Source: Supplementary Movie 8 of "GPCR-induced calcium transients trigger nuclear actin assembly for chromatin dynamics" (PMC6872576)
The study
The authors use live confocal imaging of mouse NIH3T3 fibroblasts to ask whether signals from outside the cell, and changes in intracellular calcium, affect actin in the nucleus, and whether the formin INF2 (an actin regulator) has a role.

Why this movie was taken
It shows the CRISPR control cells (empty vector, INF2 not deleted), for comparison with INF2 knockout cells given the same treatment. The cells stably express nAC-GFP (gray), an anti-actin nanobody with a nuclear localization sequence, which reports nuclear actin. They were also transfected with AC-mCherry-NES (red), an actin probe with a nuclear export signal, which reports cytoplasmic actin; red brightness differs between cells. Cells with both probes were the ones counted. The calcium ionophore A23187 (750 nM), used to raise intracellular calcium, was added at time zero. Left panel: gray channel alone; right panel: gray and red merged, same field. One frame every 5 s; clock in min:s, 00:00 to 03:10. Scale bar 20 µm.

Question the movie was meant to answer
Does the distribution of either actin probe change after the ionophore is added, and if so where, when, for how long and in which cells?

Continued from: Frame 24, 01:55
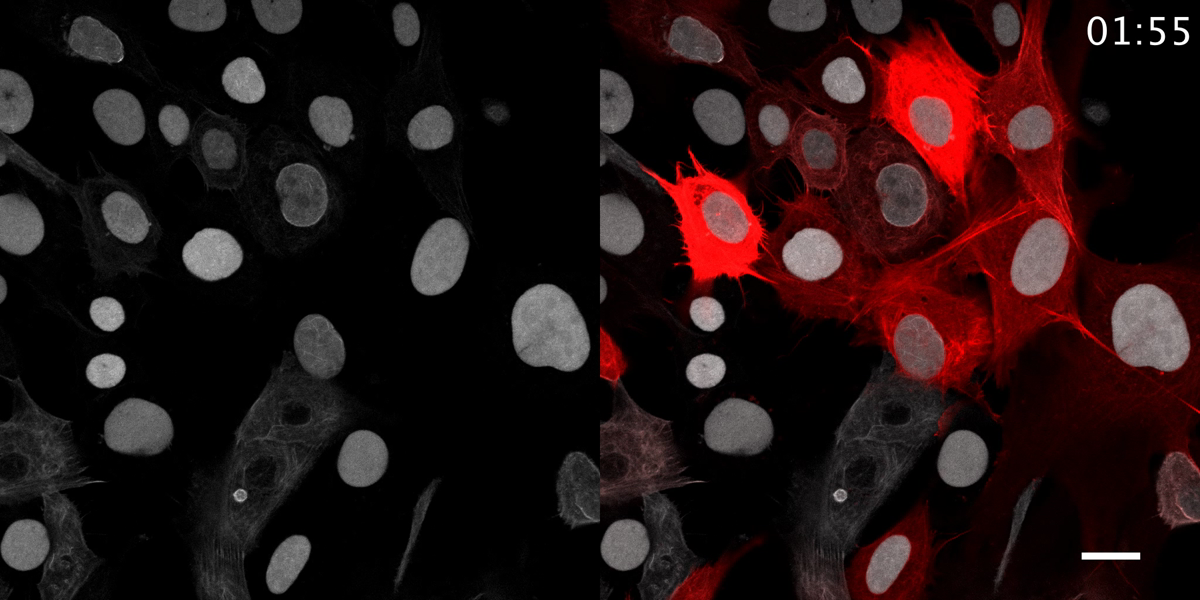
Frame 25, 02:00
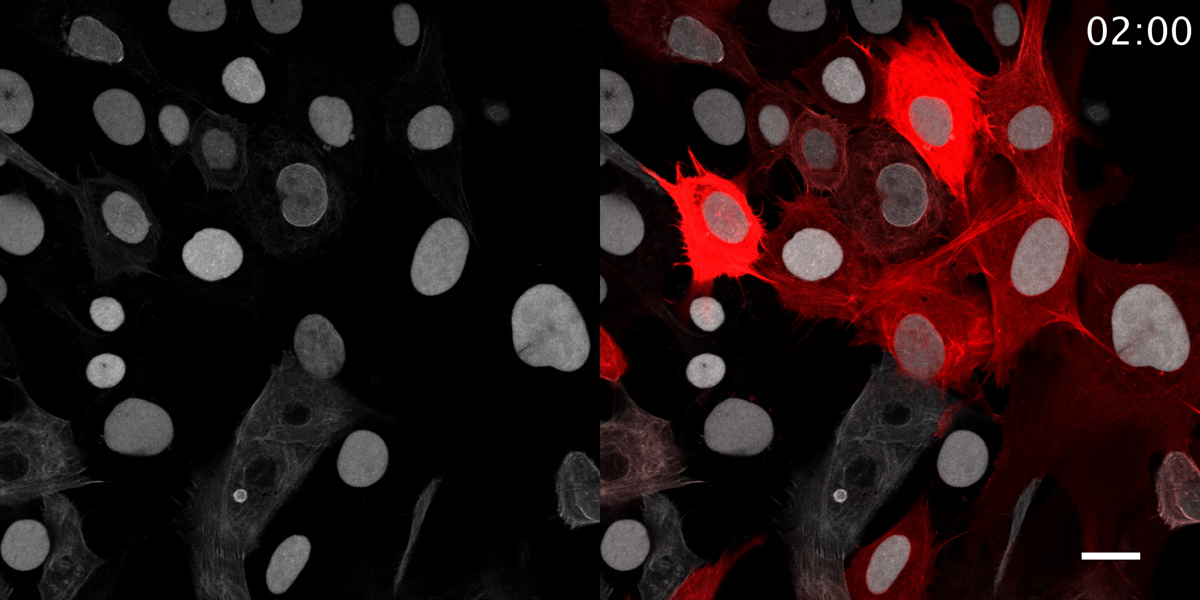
The paired cells below centre regain more of their cortical line at two minutes, although their cytoplasm still holds nAC-GFP bundles around dark nuclei. Cortex and interior filaments now coexist, as expected early in recovery. In other cells the calcium-driven reset reverses within about two minutes (PMC5140269).

Much of the rest of this step is a descent toward the cell base. In the nucleus just below centre, nAC-GFP strands thin to faint traces while AC-mCherry-NES speckle spreads across its face, as if the plane now grazes the lower nuclear surface and the cytoplasm beneath it. Long stress fibres and basal bundles sharpen in the same cell and its neighbours. Nuclear filament loss here cannot be separated from focus.

The small upper-central nucleus is smoother than a minute ago, which fits declining filaments. The largest nucleus shows its dark crease more clearly, probably a standing envelope groove, since it was also visible at 10 s. The central nucleus keeps its old rim.

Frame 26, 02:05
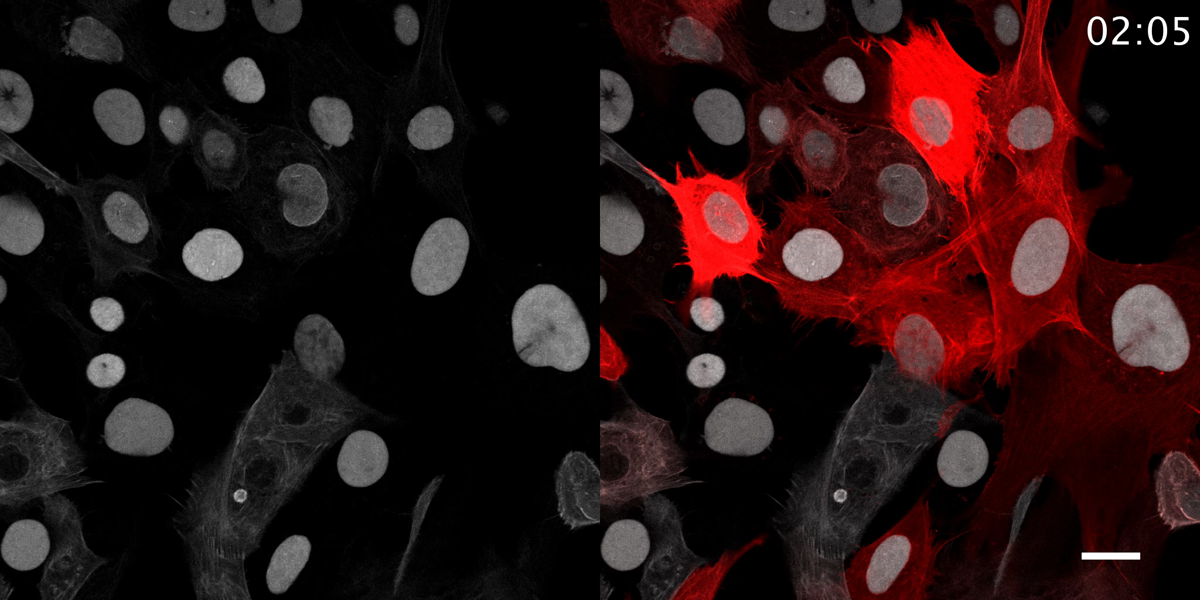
The cells are partway through recovery, now viewed near their base. In the paired cells below centre, the shared nAC-GFP border is clear again, but bundles still cross the cytoplasm and the nuclei remain darker than their surroundings. At 15 s, also close to the base, that border was dissolving, so the two pools are moving back toward the cortex.

The plane has sunk to the lower nuclear surfaces. In the brightest upper cell, AC-mCherry-NES crosses the nuclear face in parallel stripes, as expected of stress fibres running under the nucleus. Edge spikes and thin lamellae emerge around several cells in the same step, too widely for local protrusion to be the simplest cause.

In the central nucleus, the indentation facing its cytoplasm is clearer and contains AC-mCherry-NES, so it is probably an envelope fold. A short nAC-GFP strand appears inside while the rim persists; it may simply have entered view. The nucleus just below centre has lost its web to AC-mCherry-NES speckle, which this low plane alone could cause. No complete perinuclear ring is seen.

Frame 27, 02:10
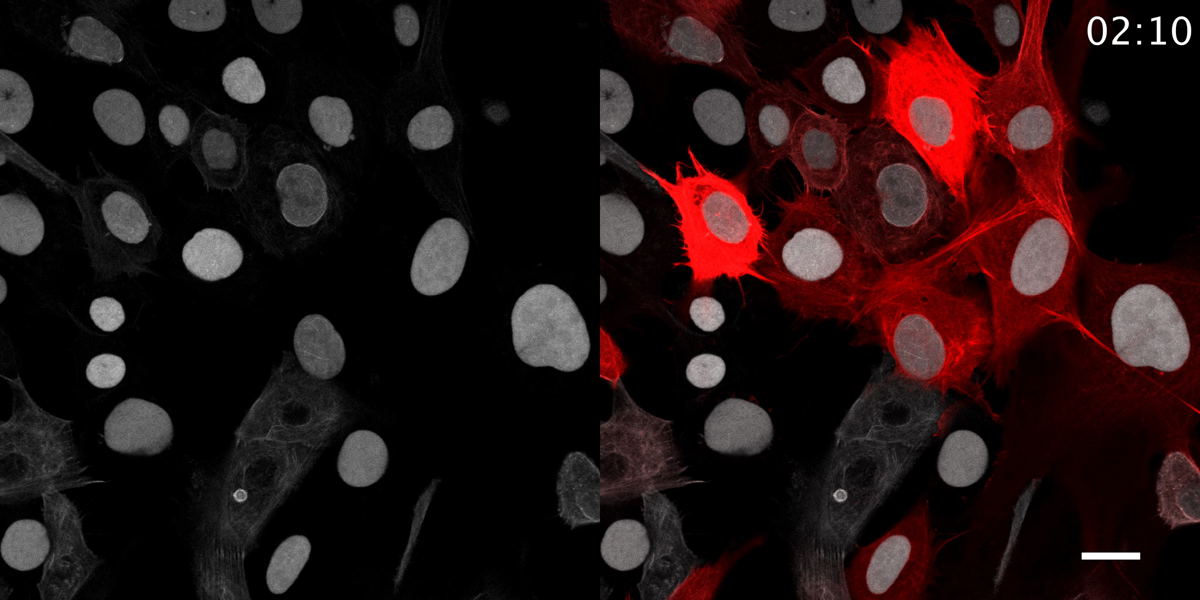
The nuclei have lost much of their filament network as the plane rises back to mid-nucleus. The nucleus just below centre clears its AC-mCherry-NES speckle and regains one long nAC-GFP strand across its lower half, with faint strands above, but not the fuller network it showed at 1:30 at a similar height. The small upper-central nucleus is nearly even, and the upper-left nucleus keeps only part of its rim. In other work on NIH3T3 cells given A23187, nuclear filaments disassemble after 2 to 4 minutes (PMC11549082), so a timed decline fits.

The paired cells keep their shared border, which was missing at that height at 1:30, although interior bundles remain. The central cell's peripheral AC-mCherry-NES fibres are also returning. The cortex is therefore being rebuilt and not merely refocused.

In the brightest upper cell, AC-mCherry-NES stripes leave the nuclear face, and the largest nucleus loses most of its crease; these follow the plane. The central nucleus keeps its rim and a shallower indentation.

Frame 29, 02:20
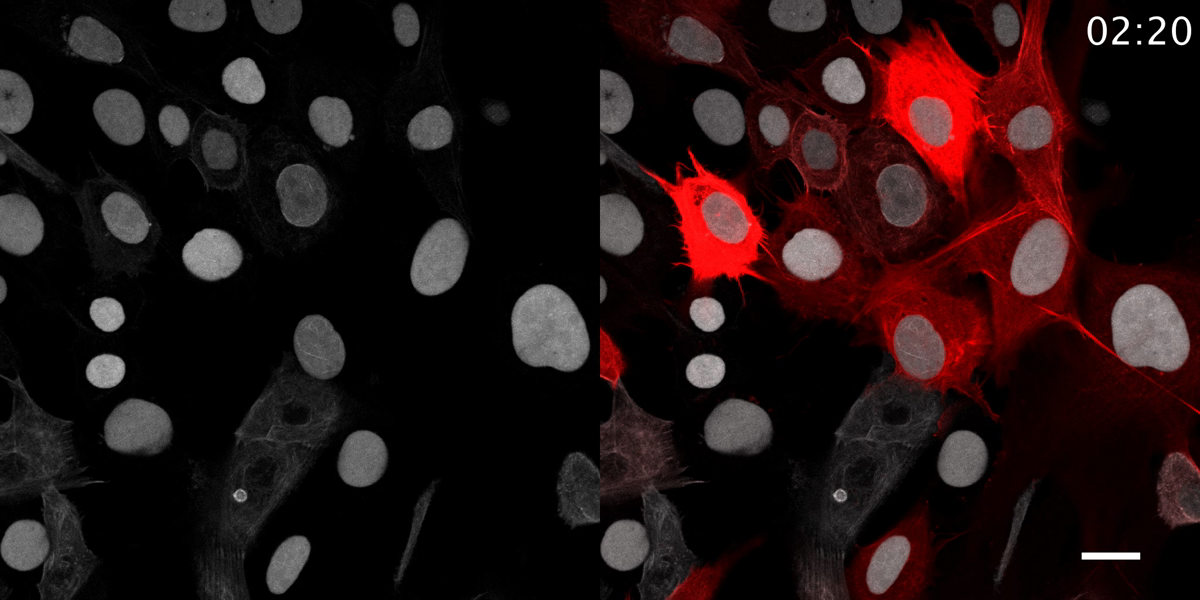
The cells continue to recover slowly from 2:10 to 2:20. In the nucleus just below centre, the long nAC-GFP strand across the lower half holds the same place and shape in every frame while fainter strands above it weaken, so the last bundle is probably more stable than the rest of the web. The small upper-central and upper-left nuclei are close to even, with only a trace of bright rim in the latter.

The paired cells keep their restored shared border and still contain some fibrous nAC-GFP around nuclei that remain darker than the cytoplasm. In the central cell, AC-mCherry-NES mesh and curls fade as long fibres along its edge become easier to see, the reverse of the change at 15 to 25 s.

The plane rises only slightly over this interval, so it explains little of this. The bundles beside the web-bearing nucleus persist, without a complete perinuclear ring. The central nucleus keeps a softened rim.

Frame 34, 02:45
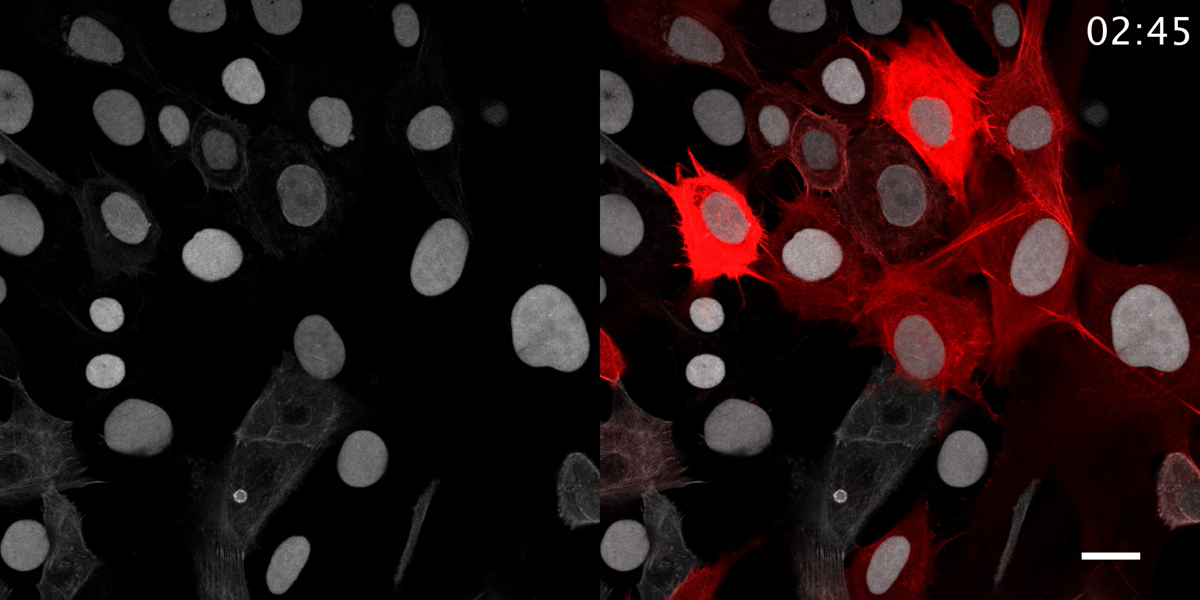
The cells lose most of what remains of the response between 2:20 and 2:45, with the plane nearly constant. In the nucleus just below centre, the long nAC-GFP strand holds through 2:25, then dims and shortens until only a faint trace remains, as expected of depolymerisation or unbundling. At 1:10, with similar nuclear profiles, this nucleus was full of strands, so focus does not explain the loss. The upper-left, small upper-central and bright upper nuclei are again almost even.

The cytoplasm changes in parallel. In the paired cells, the shared border strengthens, interior nAC-GFP falls by about a tenth and the nuclei become less dark against it. The curled AC-mCherry-NES bundles beside the web-bearing nucleus fade, and AC-mCherry-NES draws back from the small upper-central nucleus toward that cell's edge.

The central nucleus softens its long-standing rim, which may be slow filament loss too. Together these changes point to a transient reorganisation of both pools that is ending.

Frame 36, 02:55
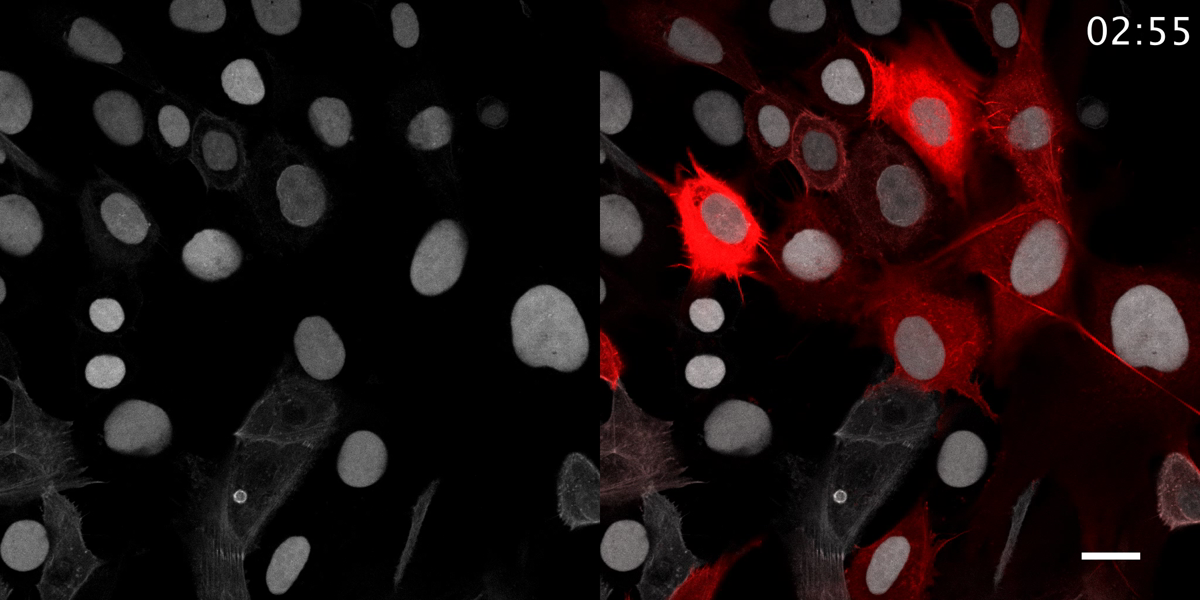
The nuclear filaments have gone, and this interval gives the cleanest test. By 2:55 the plane has risen: the brightest upper cell's flank dims, basal fibres fade, and AC-mCherry-NES speckles its nucleus and the shrinking upper-right one. At 1:20 a similar rise came with a bold web in the nucleus just below centre; now that nucleus is smooth and even, as at time zero. The upper-left nucleus, which carried a rim and strands at high planes before, is even too. A transient filament response followed by depolymerisation fits better than standing folds.

The cytoplasm gives the same answer. The paired cells show a bright shared border at this height, where at 1:20 there was none, and their interior is dimmer. The curled AC-mCherry-NES bundles beside the once web-bearing nucleus are nearly lost. INF2 involvement is not tested by this movie alone.

AC-mCherry-NES concentrated around the brightest upper cell's nucleus is probably thicker cytoplasm, since the same appearance at 1:15 reversed with focus.

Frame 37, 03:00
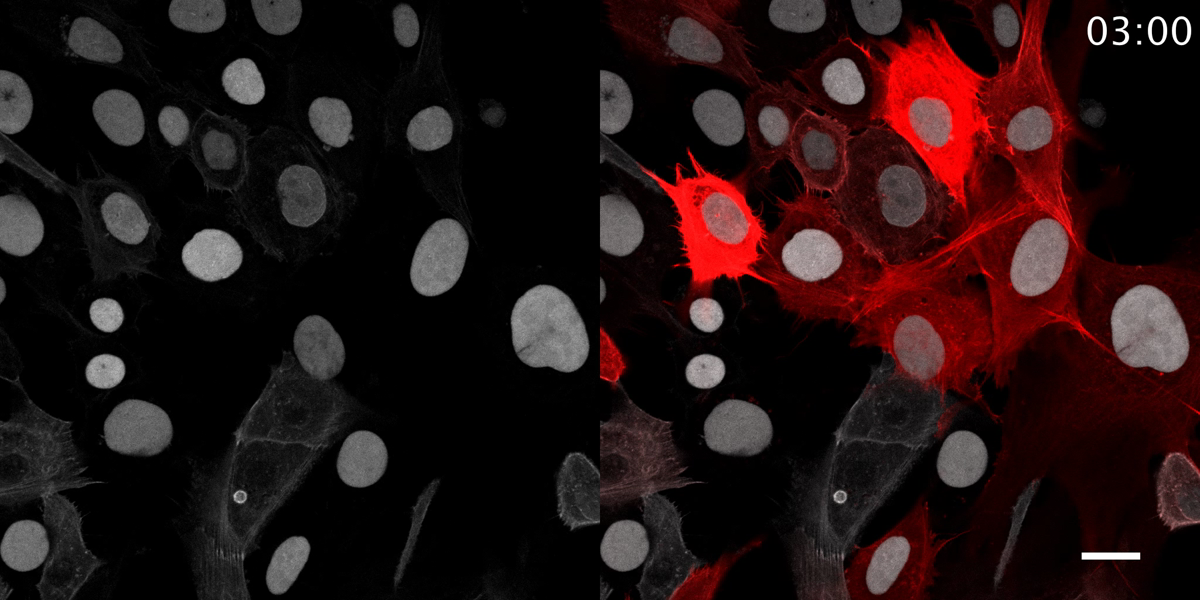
The cells have largely returned to their starting arrangement, now seen nearer the base. In the paired cells, the shared nAC-GFP border and the bright line along the lower cell's flank stand out against a dim interior, much as at time zero. At 2:05, near the base too, the border was weaker and bundles still filled the cytoplasm, so this is recovery rather than focus.

Elsewhere the plane explains most of the step. In the brightest upper cell, AC-mCherry-NES refills the flank and leaves the nuclear face, so the perinuclear concentration at 2:55 was thicker cytoplasm, not a ring. The upper-right nucleus regains its outline, and the largest nucleus shows its crease again, as expected of a groove on its underside.

The nucleus just below centre stays free of a web, with faint AC-mCherry-NES speckle. The central nucleus shows a short internal strand and its indentation, as at 2:05, so these are probably standing structures, but its rim is now weaker than it was then.

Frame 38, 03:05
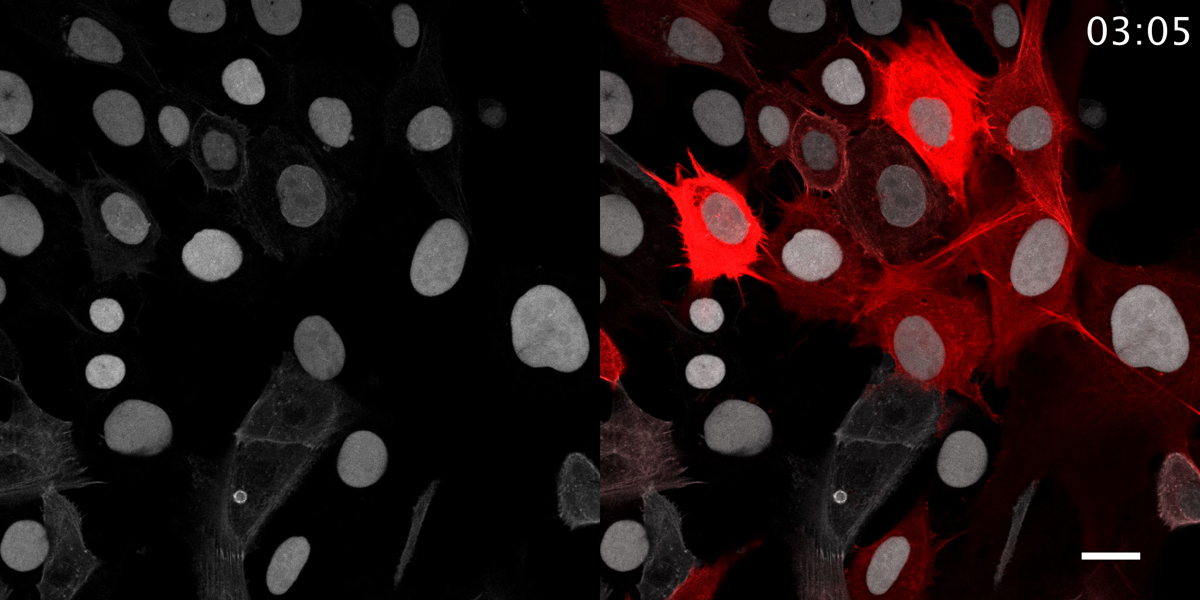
The nucleus just below centre stays free of visible filaments at 3:05, and this step confirms their loss. The plane has risen slightly off the cell base: the largest nucleus loses most of its crease, basal fibres soften in neighbouring cells, and AC-mCherry-NES speckle thins over this nucleus. A similar rise at 2:10 brought back its long nAC-GFP strand, but now nAC-GFP stays nearly even. Filaments that appeared after ionophore addition and later depolymerised fit best. A calcium-driven, INF2-dependent burst is a likely cause from other work, but neither calcium nor INF2 is measured here.

The paired cells keep their bright shared border and dim interior, and AC-mCherry-NES in the small upper-central cell again lies mainly at its edge, so the cytoplasmic recovery also holds at this height.

The central nucleus keeps a weak rim and its indentation holding AC-mCherry-NES, with its short internal strand fainter. Stress fibres and edge spikes persist, and no cell has a discrete perinuclear ring.

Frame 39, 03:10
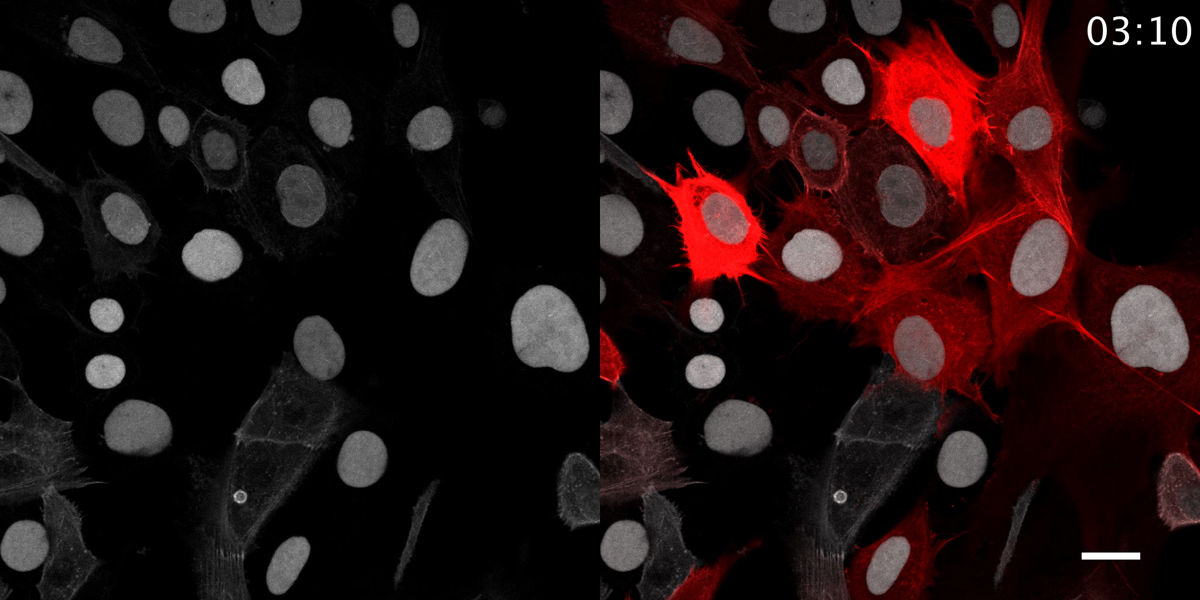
The fibroblasts end the recording close to their starting state, with both actin pools nearly unchanged from 3:05. The nucleus just below centre stays even, as a largely monomeric pool would look; its filaments appeared by about 25 s, were prominent until about 1:50, and had gone by 2:55. The upper-left, small upper-central, bright upper and bottom elongated nuclei have also lost most of the texture they gained in the first half-minute.

The paired cells again show a bright shared border and a dim interior, though the cytoplasm near the nucleus remains somewhat brighter than at time zero, so recovery is nearly but not fully complete. The central cell has its edge fibres back and has lost its mesh and curls.

The central nucleus has a weaker rim than at the start, so part of its initial rim was probably filament that has since dissolved, although a small plane difference could contribute. Across the movie, actin shifted from cortex to interior in some cells and polymerised in some nuclei, then reversed, all within about three minutes.

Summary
Fibroblasts keep actin in two pools separated by the nuclear envelope: cytoplasmic fibres, cortex and spikes, and a mostly monomeric nuclear pool. After the ionophore, some cells reorganise both pools and then largely restore them within about three minutes.

At 00:00 most nuclei show even nAC-GFP, though the central one already has a rim and strands. Between 00:10 and 00:25 several nuclei gain filaments: the one just below centre, the small upper-central, the upper-left (which also gains a rim), the bright upper and the bottom elongated one. Over the same seconds the paired cells below centre lose their bright shared border while nAC-GFP fills their cytoplasm around dark nuclei, and the central cell exchanges edge fibres for a fine interior mesh.

The changes hold through about 01:45. Some nuclei fade first; the cortical border returns from about 01:55; the last long strand just below centre disappears by 02:55. Focus shifts, strongest at 01:15 to 01:20, 02:05 and 02:55, change what is visible, but frames at similar heights early and late differ, so focus does not explain the response.

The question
Yes, both distributions change transiently in a subset of cells. Of 20 nuclei followed, five clearly gain and lose nAC-GFP texture, while most, including several large bright ones, stay even. In the cytoplasm, cortical actin falls and interior actin rises from about 00:15, peaks around 01:20 to 01:45 and is largely reversed by 03:10. The cell just below centre shows both: a nuclear web, and curled AC-mCherry-NES bundles beside its nucleus that fade from about 02:20. The small upper-central cell gains nuclear texture and draws AC-mCherry-NES toward its nucleus.

Peripheral AC-mCherry-NES loss in the brightest upper cell at 01:15 was focus. No complete, sharp perinuclear ring is clear, and saturation could hide one in the two brightest cells. The pattern matches the calcium-driven actin reset of other cells (PMC5140269) and the transient nuclear filaments A23187 induces in NIH3T3 cells (PMC11549082). In the companion INF2-knockout movie under the same treatment, nuclei stay even and cell borders stay bright despite a marked focus shift, which supports a need for INF2. Calcium is not measured here and there is no ionophore-free comparison.

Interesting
First, the central nucleus starts with an nAC-GFP rim that stays strong until about 01:45 and is roughly a sixth weaker by 03:10. Its filaments may have formed before recording and then dissolved, or a fold may lie differently in the plane. Fairly sure of the change, unsure of the cause. Pre-addition z-stacks with an envelope marker would tell.

Second, responding nuclei switch on almost together but switch off at different times: strands fade in the upper-left nucleus by about 01:45, whereas one strand just below centre lasts past 02:45. Cells may differ in how long calcium stays high. Sure of the sequence, guessing at the cause; a calcium sensor imaged with nAC-GFP would test it.

Third, one of the paired cells keeps a small nAC-GFP ring, about 4 µm wide, throughout. It could be actin around a vacuole or macropinosome, or a small nuclear fragment; low confidence. Dextran uptake, DNA and lamin staining would distinguish these.

